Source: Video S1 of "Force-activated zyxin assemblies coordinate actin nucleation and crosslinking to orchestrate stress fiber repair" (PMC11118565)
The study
The authors use purified proteins, and some live-cell imaging, to ask how the LIM-domain protein zyxin acts with its partners when actin structures are mechanically damaged.

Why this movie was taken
It is part of the basic single-filament assay; no cells are filmed. Myosin motors fixed to a coverslip pull on fluorescent actin filaments once ATP is added, and TIRF images are taken every 3 s. The file joins several clips: full-length zyxin, a zyxin fragment with only the LIM domains, and FHL3, another LIM protein; the exact clip order is not known. Actin is cyan and LIM protein magenta in merges. The last clip stacks merge, FHL3 and actin, the single channels in inverted grey (dark = signal). Its label says 100% ATTO 488 actin and 250 nM FHL3, but the methods give Alexa 488-phalloidin actin for FHL3. Clock is min:s; scale bar 2 µm. On-screen titles include the authors' interpretation.

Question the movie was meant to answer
Where does LIM protein signal appear relative to actin filaments under motor force, and how do both change over time?

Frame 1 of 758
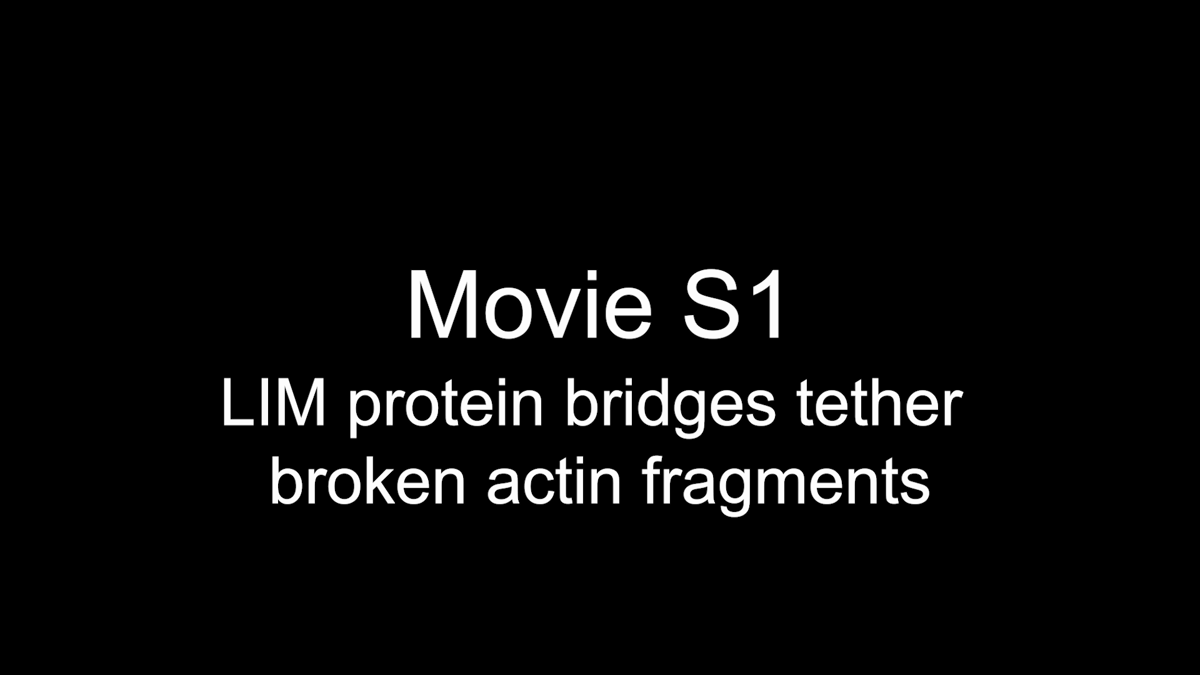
The system is a minimal force-bearing actin network built from purified parts, with no cell around it. Actin filaments are polar, two-stranded polymers. Myosins fixed to the coverslip grip them and, once ATP is added, hydrolyse it to walk along them. A filament held by motors that pull unequally or in opposing directions should come under tension, bend, and sometimes break.

Zyxin carries three LIM domains at its C-terminus, plus an N-terminal region that recruits partners such as VASP and α-actinin. In cells, zyxin rapidly collects where stress fibres tear, and earlier work showed that LIM domains of zyxin and FHL proteins prefer strained actin over relaxed actin. Comparing full-length zyxin, its LIM fragment and FHL3 asks whether LIM domains alone suffice. With frames every 3 s, the key questions are whether LIM signal appears before or after a filament breaks, whether it spans the gap, and whether the fragments then move together.

No filament or LIM protein is visible yet: this is a title card, so the system's starting state is unknown. Its wording, that LIM protein "bridges tether broken actin fragments", is the authors' conclusion, still to be tested against the clips.

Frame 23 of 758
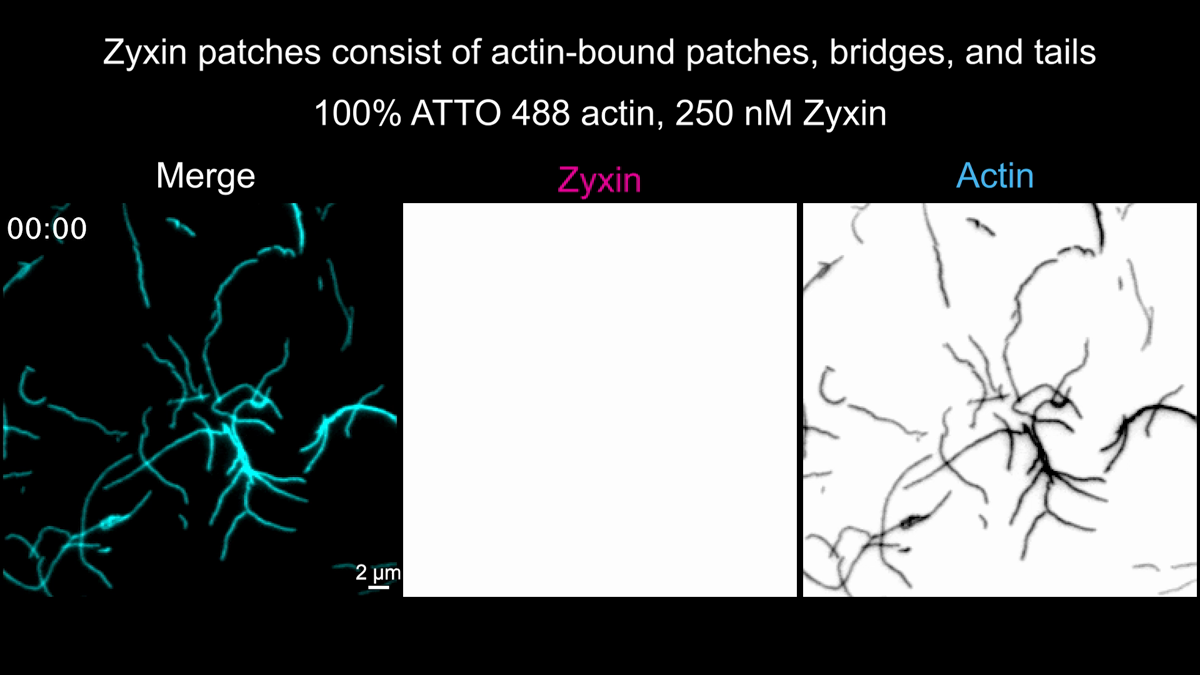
The actin is already bound to the myosin surface, but zyxin has not detectably joined it. At 00:00 of this clip, labelled 250 nM zyxin and probably the full-length protein, single filaments and thicker bundles with splayed ends show clearly in the actin channel, while the zyxin channel is blank. Bare filaments fit the idea that zyxin has little affinity for relaxed actin. However, one frame cannot show whether zyxin and ATP have reached the filaments yet, and the display contrast could hide weak binding.

Many filaments follow wavy, kinked paths, probably because motors pin them at many points along their length. The long arc leading up from the central bundle is interrupted by short gaps, so some actin seems to be fragmented already, with no zyxin at those gaps. Such bends and gaps do not by themselves reveal tension. The useful test is whether zyxin appears once filaments start to move, and whether it precedes new breaks.

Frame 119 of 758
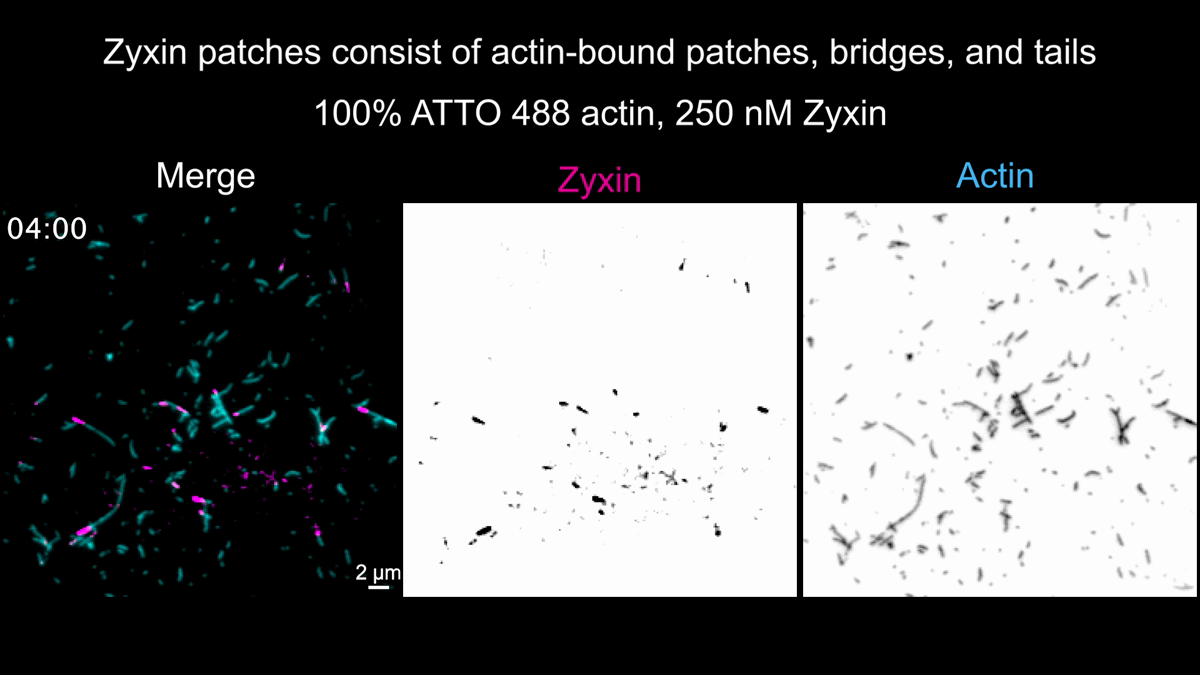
The motors are now tearing the actin apart, and zyxin has joined it at only a few sites. Actin lies still and zyxin-free through 00:09; by 00:15 filaments are moving and breaking and the first zyxin patches are there, so both probably start as ATP takes effect. Most long filaments have broken by 01:21, and the central bundle shrinks to a small cluster. This fits ATP-driven myosins pulling against one another; detachment or bleaching may add to the actin loss.

Zyxin marks some sites before they part. On one filament at the left it sits at a kink at 00:15 while actin is still continuous; the pieces separate by about 00:30, and zyxin stays on the right-hand piece's end as the other crumbles. Most actin remains bare, so being bound to motors is not enough to recruit zyxin.

At upper right, zyxin spans a break in one filament from about 01:00 until 03:15 and is then lost, so bridges form here as well as tails. Other sites, such as the end of the thick bundle at the right, keep zyxin through 04:00.

By 04:00 many small zyxin puncta lie below the central cluster, where bundled actin used to be. They may be zyxin on actin remnants or stuck to the surface.

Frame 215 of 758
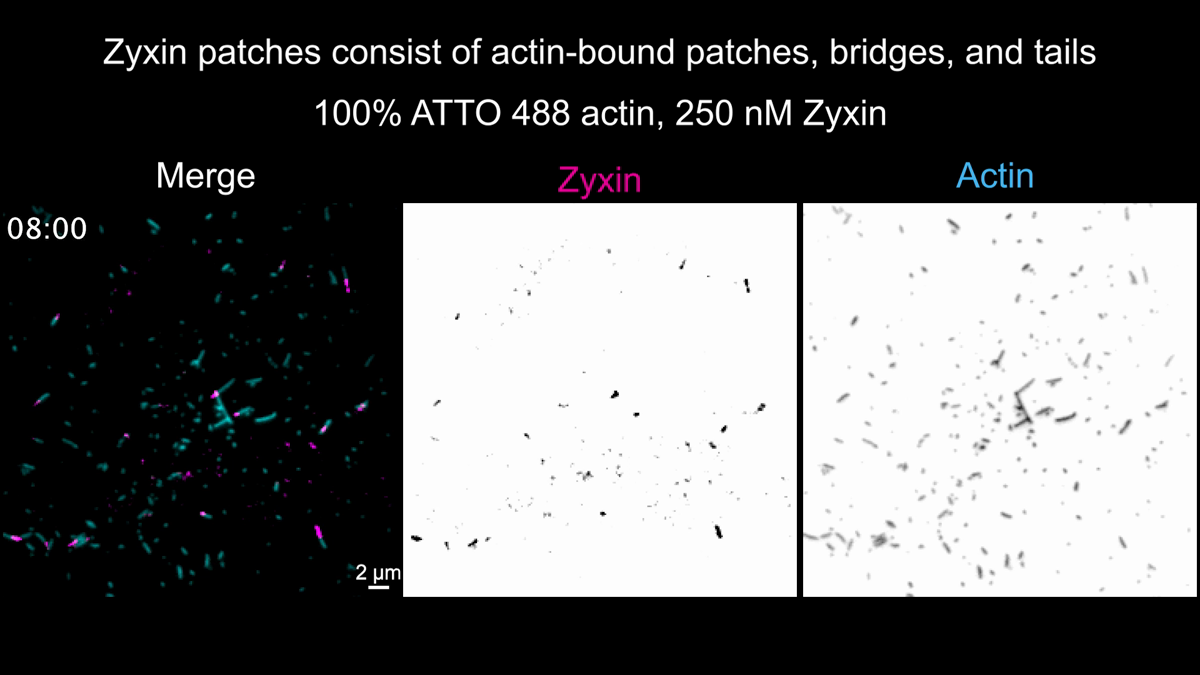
The motors keep shredding the actin, while zyxin holds on at a few sites and is lost from others. The long curved bundle at lower left is still intact at 04:39, has crumpled by 05:21 and has largely dispersed into short pieces by about 07:00, probably through opposing motor pulls. The V-shaped central cluster survives, perhaps because its bundled filaments share load.

Zyxin keeps its patch at one tip of that cluster throughout, and patches at lower right and upper right persist without clear growth. Both project from short filaments with little actin beneath them, so tails can outlast and extend beyond visible actin. Binding is not always lasting: a leftward filament has lost its end patch by about 05:00 while actin remains, and the right-edge bundle and its large patch are mostly gone by about 06:40.

The small puncta fluctuate in number, with more around 06:00 to 06:45. Roughly a third are found again at nearly the same spot 20 s later, far more than chance, while the rest come and go. Puncta sit on visible actin more often than chance, but most do not. They are therefore probably a mixture of zyxin on actin remnants and zyxin held on the surface. No clear bridge joining two fragments is resolved in this interval.

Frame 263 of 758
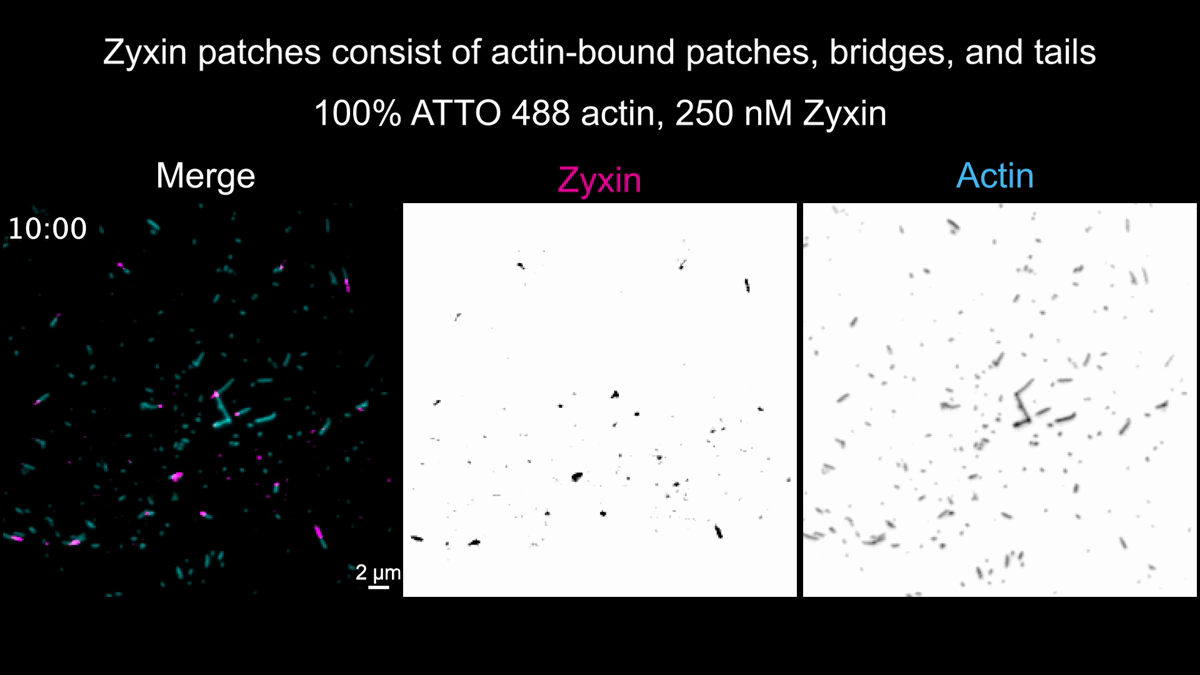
The motors have largely finished shredding the actin, yet zyxin keeps gaining and losing sites. Many of the larger fragments, including the V-shaped cluster, barely move from 08:00 to 10:00, although smaller pieces still shift or disappear. Motors may now hold these fragments in balance or have too little ATP to move them; the frames cannot distinguish these.

Zyxin builds a compact patch below and left of the cluster, clear by 08:21 and larger by 10:00. Smaller patches at the ends of two short fragments at upper left, already there near the start of this interval, strengthen and weaken without being lost for good. Zyxin recruitment therefore continues after the main breakage, perhaps at locally strained or damaged actin, or by gathering existing zyxin-bound debris. Meanwhile, zyxin fluctuates on a fragment right of the cluster and is nearly gone by 10:00 although most of its actin remains, so binding again depends on more than the presence of actin.

The tail-like patches at upper and lower right persist. Many small puncta come and go within seconds, but about a third recur at the same spots over 20 s. Zyxin thus has both long-lived and transient associations, but no new bridge is resolved.

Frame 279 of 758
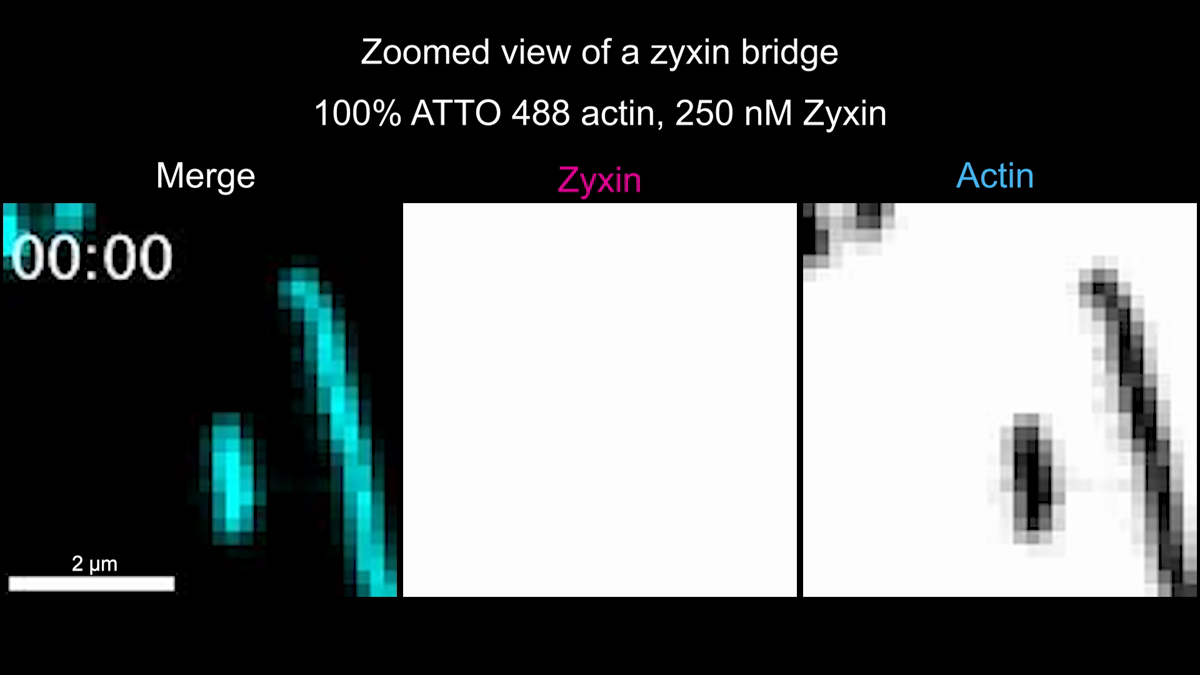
The actin is back at an early, zyxin-free stage because the same experiment is shown again, magnified: this is a small region at the upper right of the wide view, with the clock back at 00:00, so zyxin has not come off the fragments seen at 10:00. A long, gently curved filament or thin bundle, at least 4 µm long, lies about 1 µm from a separate piece roughly 1.5 µm long, and neither carries detectable zyxin. As in the wide view, actin alone, including its visible ends, is not enough to recruit zyxin. The wide view showed actin lying still at this time, so the motors have probably not yet begun to pull.

No zyxin bridge exists yet, and the trace of actin signal between the two pieces is too weak to call a connecting filament. Convincing bridging would need the long filament to break, zyxin to span the new gap, and both fragments to then move together. Zyxin joining these already separate pieces would instead suggest crosslinking, not holding together a break.

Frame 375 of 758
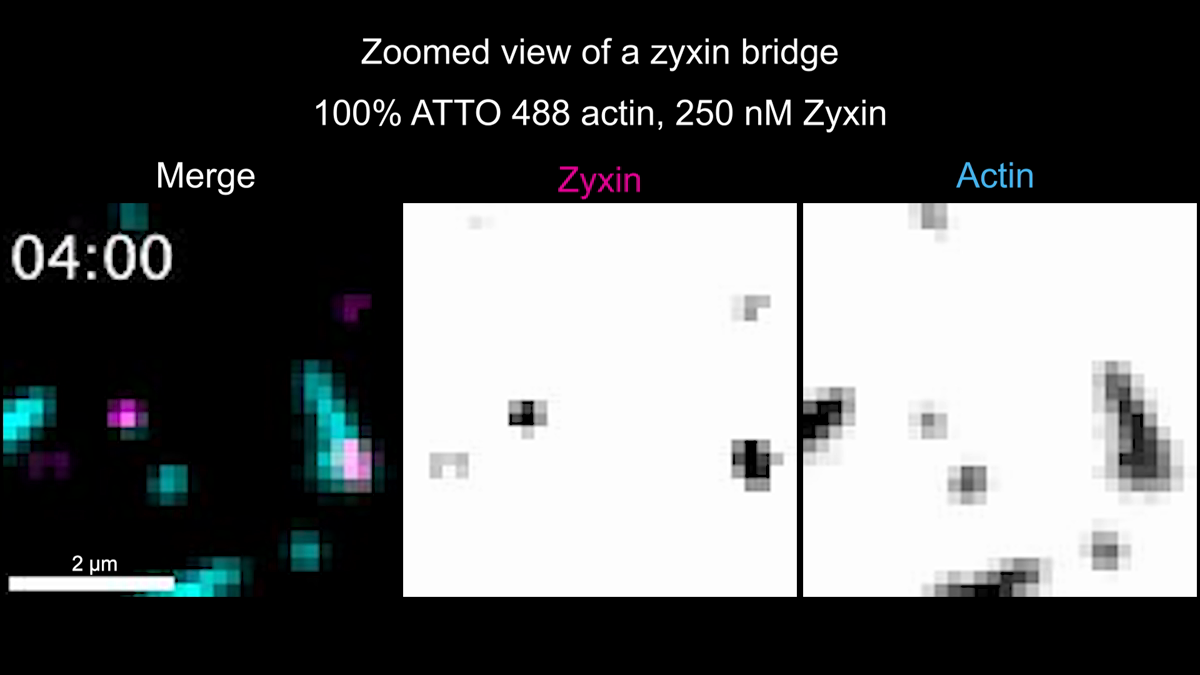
Full-length zyxin marks the bend where this filament is about to part, then spans the gap and appears to tether the fragments until it is lost. Motors start bending the filament at about 00:12. At 00:45 a faint zyxin signal sits at the bend while actin there is nearly as dense as elsewhere. Actin then thins to about half by 00:51 and a quarter by 01:00, when zyxin becomes dense, and the gap is open by 01:06. Zyxin therefore begins to arrive before the visible break but builds up mostly as actin fails, as expected if it binds strained or partly broken filaments.

The bridge holds for about 2 min. The gap stretches slowly from about 0.75 to 1.2 µm and the zyxin patch lengthens with it, while the left fragment straightens and pivots. Zyxin is still dense at 03:15 and gone from the gap at 03:21, apart from a brief return at the left fragment's end at 03:27. The gap then reaches about 3 µm by 03:57, widening more than ten times faster than before. That release supports a load-bearing tether, although thin, undetected actin inside the bridge could have carried the load, or stronger pulling could have ruptured it.

Zyxin remains at the right fragment's lower end, so its loss is local.

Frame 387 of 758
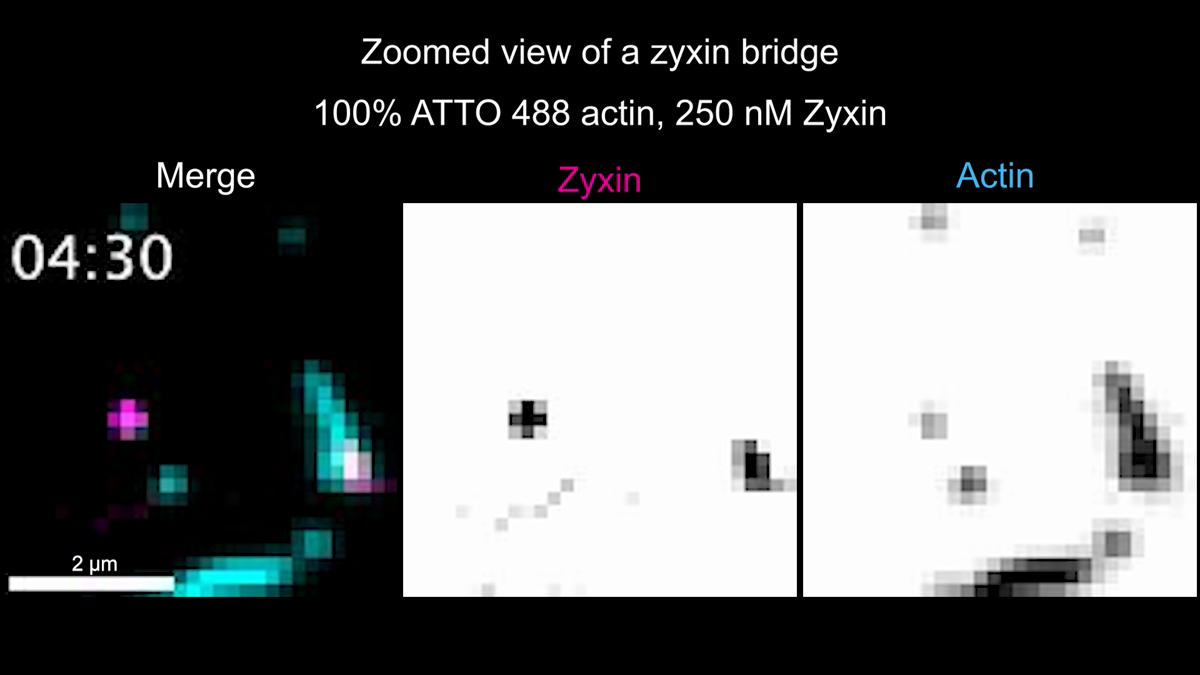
With the bridge gone, the two former partners behave independently, as expected if nothing still links them. The left fragment keeps retreating and is out of the field by 04:12, while the right fragment stays almost still through 04:30. Another actin filament or bundle meanwhile advances into view from below without detectable zyxin. Motors are therefore still moving actin here, so the right fragment's stillness is probably not due to ATP depletion; balanced or stalled motors could be holding it.

Zyxin stays on the right fragment's lower end throughout, and on a small punctum with weak actin signal that does not move. This fits stable or continually renewed binding, perhaps at damaged actin, although the punctum could also be stuck to the surface. Zyxin does not form a new bridge, and the faint specks elsewhere are too brief to interpret. The separation fits a lost tether, but does not show whether zyxin had borne load.

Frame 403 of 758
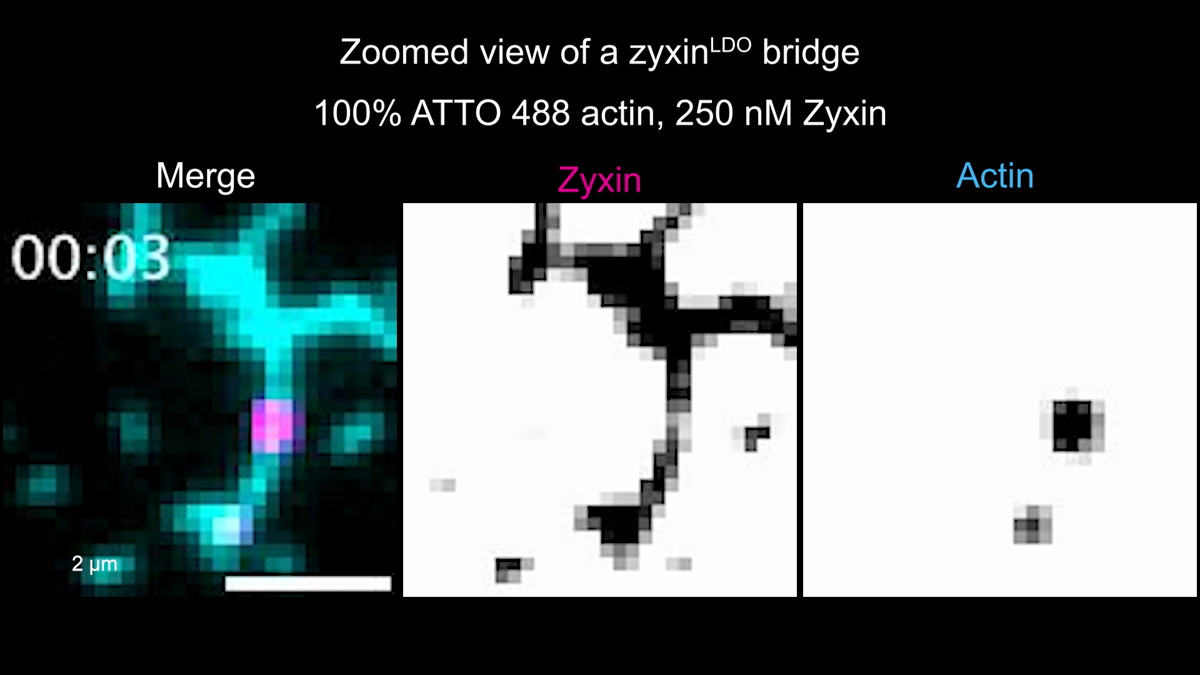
Zyxin's LIM domains alone can gather at one spot on actin, as this new clip of the LIM-only fragment (zyxin-LDO) shows. The single-channel labels appear swapped: in the merge, the branched network is actin and the two spots are LDO. At 00:03 a thin actin strand, roughly 2 µm long, links a thick branched bundle to a smaller cluster below. LDO forms a dense patch of about 0.6 µm midway along it and a weaker one on the cluster, leaving nearly all other actin bare.

The N-terminal region is therefore not needed for such selective binding. Actin dims under the main patch but is not clearly interrupted, so LDO probably marks a strained or partly damaged stretch, perhaps where some filaments in a bundle have already broken. Pre-existing LDO aggregates are another possibility. No bridge across a gap is evident yet; if the strand parts here, LDO will have preceded the visible break, as full-length zyxin did more briefly at its bend.

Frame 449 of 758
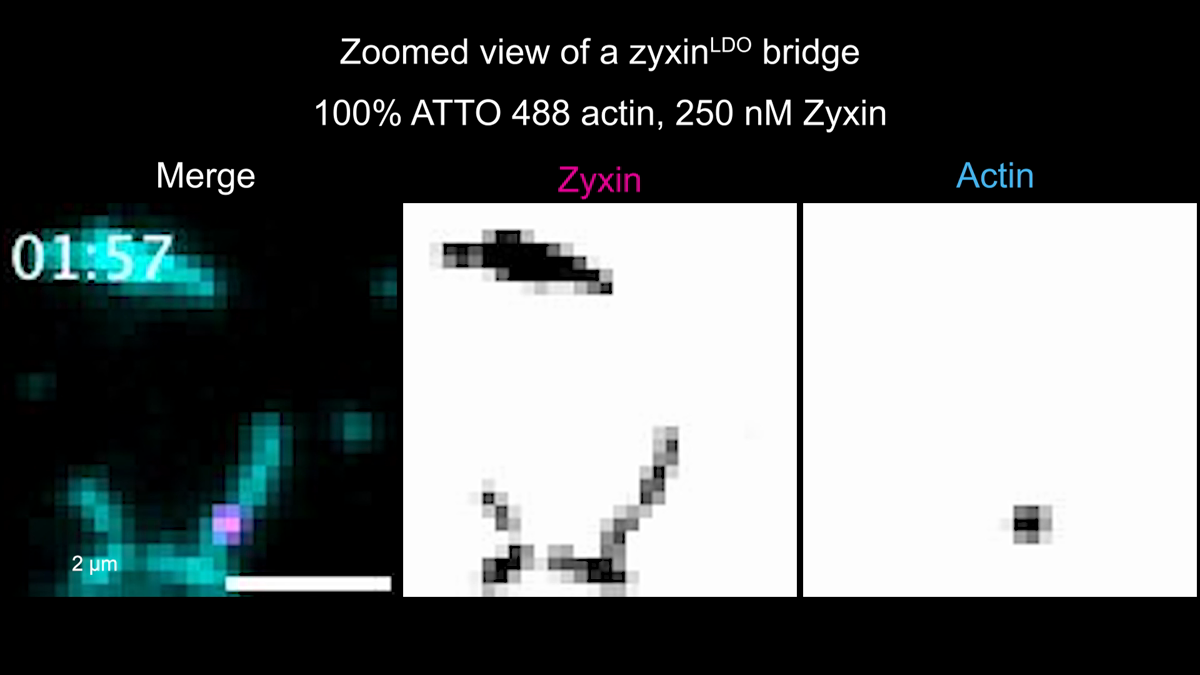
The LIM-only fragment holds a site on actin before it visibly breaks, and the actin separates there when the patch disappears. While motors pull side branches off the bundle above, LDO stays on the strand; its patch fluctuates and reaches about 1.2 µm at 01:18. Actin beneath it falls to about half the density of the neighbouring strand from 00:42, partly refills at 01:18, perhaps because the upper piece slid down, and dims again by 01:27. It never clears to background while LDO is present. LDO is still dense at 01:27 and gone by 01:33, when an empty gap of nearly 1 µm lies there; by 01:57 the upper fragment has moved much farther off.

LDO therefore precedes the visible break, though damage too small to resolve could have recruited it. The LIM domains may be enough to tether a narrow break, but an actin-free gap spanned by LDO is not clearly resolved. Residual actin may have shared the load, and rupture or unbinding could explain the loss.

LDO's lower patch strengthens by 00:09, varies as the neighbouring actin cluster separates, weakens after about 00:50, and remains mostly detectable on the nearly stationary lower fragment. The loss at the break is therefore local.

